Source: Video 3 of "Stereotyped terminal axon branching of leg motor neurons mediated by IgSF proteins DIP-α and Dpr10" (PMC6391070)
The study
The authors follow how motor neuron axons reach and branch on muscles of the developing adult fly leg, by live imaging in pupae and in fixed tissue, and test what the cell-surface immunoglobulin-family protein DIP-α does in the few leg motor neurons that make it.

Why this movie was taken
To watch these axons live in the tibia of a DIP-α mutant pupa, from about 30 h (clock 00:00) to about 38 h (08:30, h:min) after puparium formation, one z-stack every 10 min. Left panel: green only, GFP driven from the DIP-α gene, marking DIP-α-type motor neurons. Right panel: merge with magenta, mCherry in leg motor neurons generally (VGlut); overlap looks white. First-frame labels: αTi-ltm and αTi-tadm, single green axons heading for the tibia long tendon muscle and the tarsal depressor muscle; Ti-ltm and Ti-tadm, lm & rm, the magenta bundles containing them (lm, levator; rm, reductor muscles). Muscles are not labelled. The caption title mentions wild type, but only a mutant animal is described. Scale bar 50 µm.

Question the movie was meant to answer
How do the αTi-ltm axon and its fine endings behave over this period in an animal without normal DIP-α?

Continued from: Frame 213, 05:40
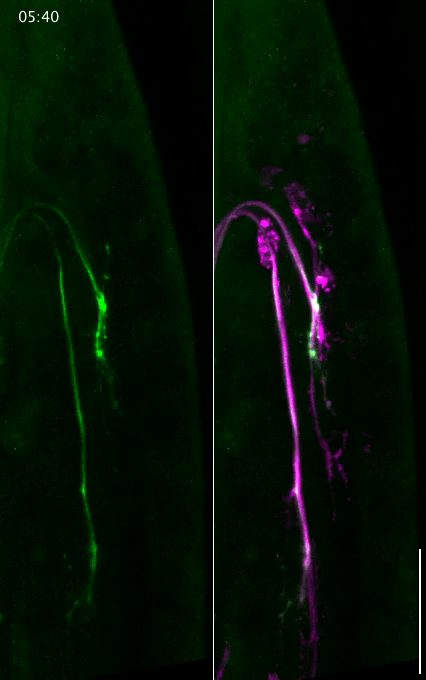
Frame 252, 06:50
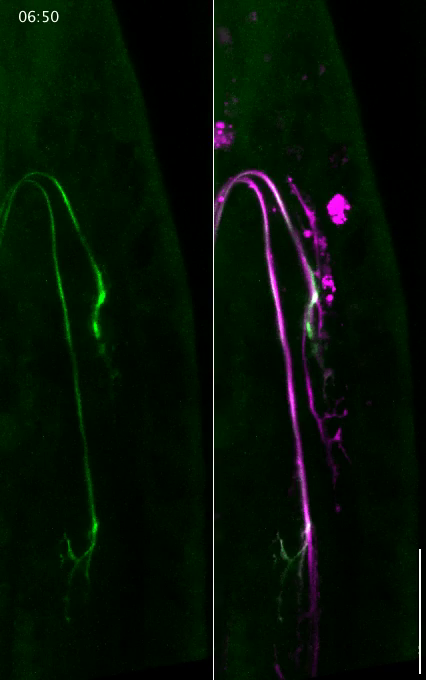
Without normal DIP-α, αTi-ltm is giving up the first arm while keeping a short core in the second. In the first arm, separate beads reappear out to about 27 µm by 06:10, shrink to a short prong by 06:30 and are undetectable by 06:50. In the second, the thick strand becomes beaded around 06:00, with thin threads reaching 50-60 µm, then gathers into bright swellings about 8 and 22 µm from the split. The core therefore stays about 25 µm long, with a faint thread still running to 45-50 µm at 06:50. Withdrawn membrane probably pools in the core again.

The Ti-ltm neighbours keep a slender first-arm process and a branched second-arm ending beyond 70 µm, so the first-arm loss is αTi-ltm's own. αTi-tadm, also lacking DIP-α, turns its dim tuft into a forked, continuous side ending by 06:50, reaching nearly 40 µm. A mutant axon of this type can therefore form a side ending, although in other work loss of DIP-α disrupts terminal branches of this neuron too (PMC12135937).

A granular mCherry body crawls along the Ti-tadm bundle and away, probably a hemocyte, and similar bodies shift along the first arm beside Ti-ltm.

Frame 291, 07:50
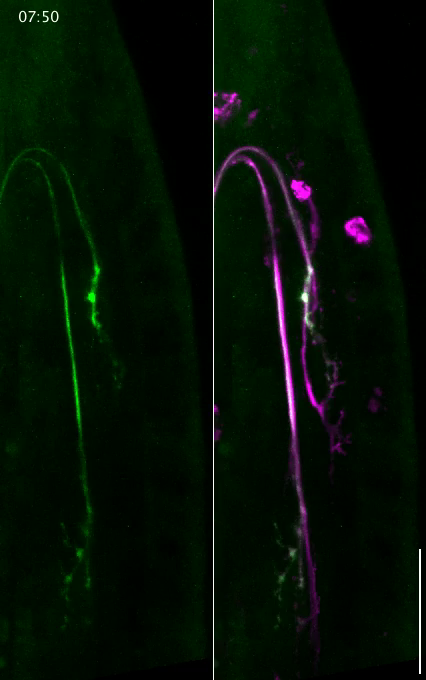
Without normal DIP-α, αTi-ltm keeps its near second-arm core and one thin thread beyond it, but adds no thick side branch. In the first arm, a fine prong reaches less than 10 µm at 07:00-07:10 and is gone by 07:20, with no visible replacement. The axon therefore still probes that route, but less than before. In the second arm, the core is a beaded strand of about 28-35 µm at every step. From its end a faint thread runs obliquely to about 43 µm at 07:10 and 45-50 µm from 07:20 to 07:50, ending in a few beads. Its length barely changes over that half hour, so this process is being held rather than cycling as the first-arm ones did, yet it does not thicken.

The Ti-ltm neighbours keep a first-arm process and a branched second-arm ending near 80 µm. αTi-tadm keeps its forked side ending throughout the hour, although it becomes more beaded. Persistence without thickening or branching would fit weak muscle adhesion, though muscle is unlabelled.

Granular mCherry bodies change shape and travel back and forth beside the first arm, supporting hemocytes there.

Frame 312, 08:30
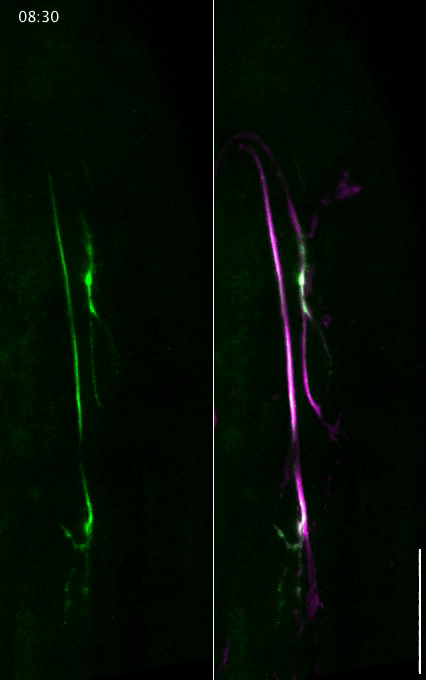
Without normal DIP-α, αTi-ltm is still sending out fine processes when the movie ends at about 38 h, but it has no thick side branch. Its second-arm core, about 28 µm long, swells and thins along its length, now with a swelling about 14 µm from the split. The oblique thread persists at 40-50 µm. A second is faintly visible beside the Ti-ltm bundle from about 08:00 and still reaches about 65 µm at 08:30, slightly beyond αTi-ltm's earlier reach in this arm. Outgrowth therefore continues, and this thread has already lasted about 30 min.

αTi-ltm shows no clear GFP in the first arm. The bend and proximal trunks fade in the last steps, so a depth change may exaggerate this and Ti-ltm's shorter process there. Ti-ltm keeps its second-arm ending beyond 70 µm, though less branched, and αTi-tadm reshapes its side ending into a bright hook with beads beyond.

Over 8.5 h, αTi-ltm ends with one maintained, unbranched strand in the second arm, thin threads beyond it and no first-arm ending, while the split has been carried over 90 µm toward the proximal tibia. Lack of a side branch is consistent with DIP-α helping stabilise muscle contacts, but muscle is unlabelled, so this remains an inference.

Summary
Motor axons follow shared bundles, leave at set points and probe target tissue with filopodia; adhesive contacts can be kept as branches. In other work, DIP-α on motor neurons binds Dpr10 on muscle, and larval axons lacking DIP-α still make filopodia but fail to stabilise some of them (PMC6391064). Here GFP reports DIP-α gene activity in neurons lacking normal DIP-α.

At 00:00, αTi-ltm had already reached the Ti-ltm split. By 00:30 it reached about 46 µm into the first arm, toward the proximal tibia, and probed the second, distal arm. The first-arm ending collapsed and rebuilt repeatedly (01:10, 02:20, 03:30). About 80% of the GFP beyond the split lay in that arm in the first hour, roughly half from 01:30 to 03:30, about a quarter near 04:00 and under a tenth in most steps from 05:30; it was undetectable by 06:50, returned as a short prong, then was gone from 07:20. In the second arm a beaded core of about 25-30 µm lasted from about 03:20 to the end, with thin threads mostly reaching 40-50 µm from about 05:00 and two present at 08:30. The Ti-ltm neighbours also remodelled but kept a far second-arm ending. αTi-tadm formed a side ending that lasted from 06:50, though it was reshaped.

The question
Partly answered. In this mutant, αTi-ltm reaches its branching region and keeps producing fine processes. Most first-arm processes bead or withdraw within one to a few 10-min steps (00:30, 01:10, 02:20, 03:30), but the near second-arm strand lasts about five hours, so consolidation is limited rather than absent. What is missing by about 38 h is a lasting side branch. In a companion movie with DIP-α restored, αTi-ltm forms a side branch at about 36 h that persists to the end; in the companion mutant movie the ending stays an unbranched, beaded strand. That comparison supports a stabilising role for DIP-α, from one animal each. First-arm loss is weaker evidence, because the restored animal shows no comparable first-arm ending at 35 h either. In wild-type animals stable Ti-ltm branches are described only at about 43-45 h, after this movie ends. Unlabelled muscle and late fading leave the adhesive cause inferred.

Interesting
1. The whole nerve slides through the leg. By 08:00 the bend moved about 120 µm and the split about 93 µm toward the proximal tibia, while from 02:00 the leg outline hardly moved. Bend to split grew from about 20 to 47 µm along the leg. Wild-type leg axons shift similarly in a companion movie, so this probably accompanies normal leg extension, and it may strain weak contacts. Fairly sure of the movement; how much the axon lengthens is less certain, because αTi-tadm's early swelling and its later side ending are different sites. Track muscle, tendon and photoconverted axon marks in 3D, then alter leg extension.

2. αTi-ltm's swellings often precede new processes, and GFP passes from the first arm to the second over hours. The arms may share limited membrane or cargo, but step-to-step gains and losses in the two arms are only weakly opposed. Low confidence. Image membrane and actin markers every minute, then ablate one arm.

3. Granular mCherry bodies travel beside the axons and can resemble axon swellings, probably hemocytes carrying engulfed neuronal material; hemocytes roam and engulf cells in the pupal tarsus (PMC11611951). Fairly sure they move independently; their identity and any role in pruning are unknown. Label hemocytes, then deplete them or block engulfment and measure axon turnover.

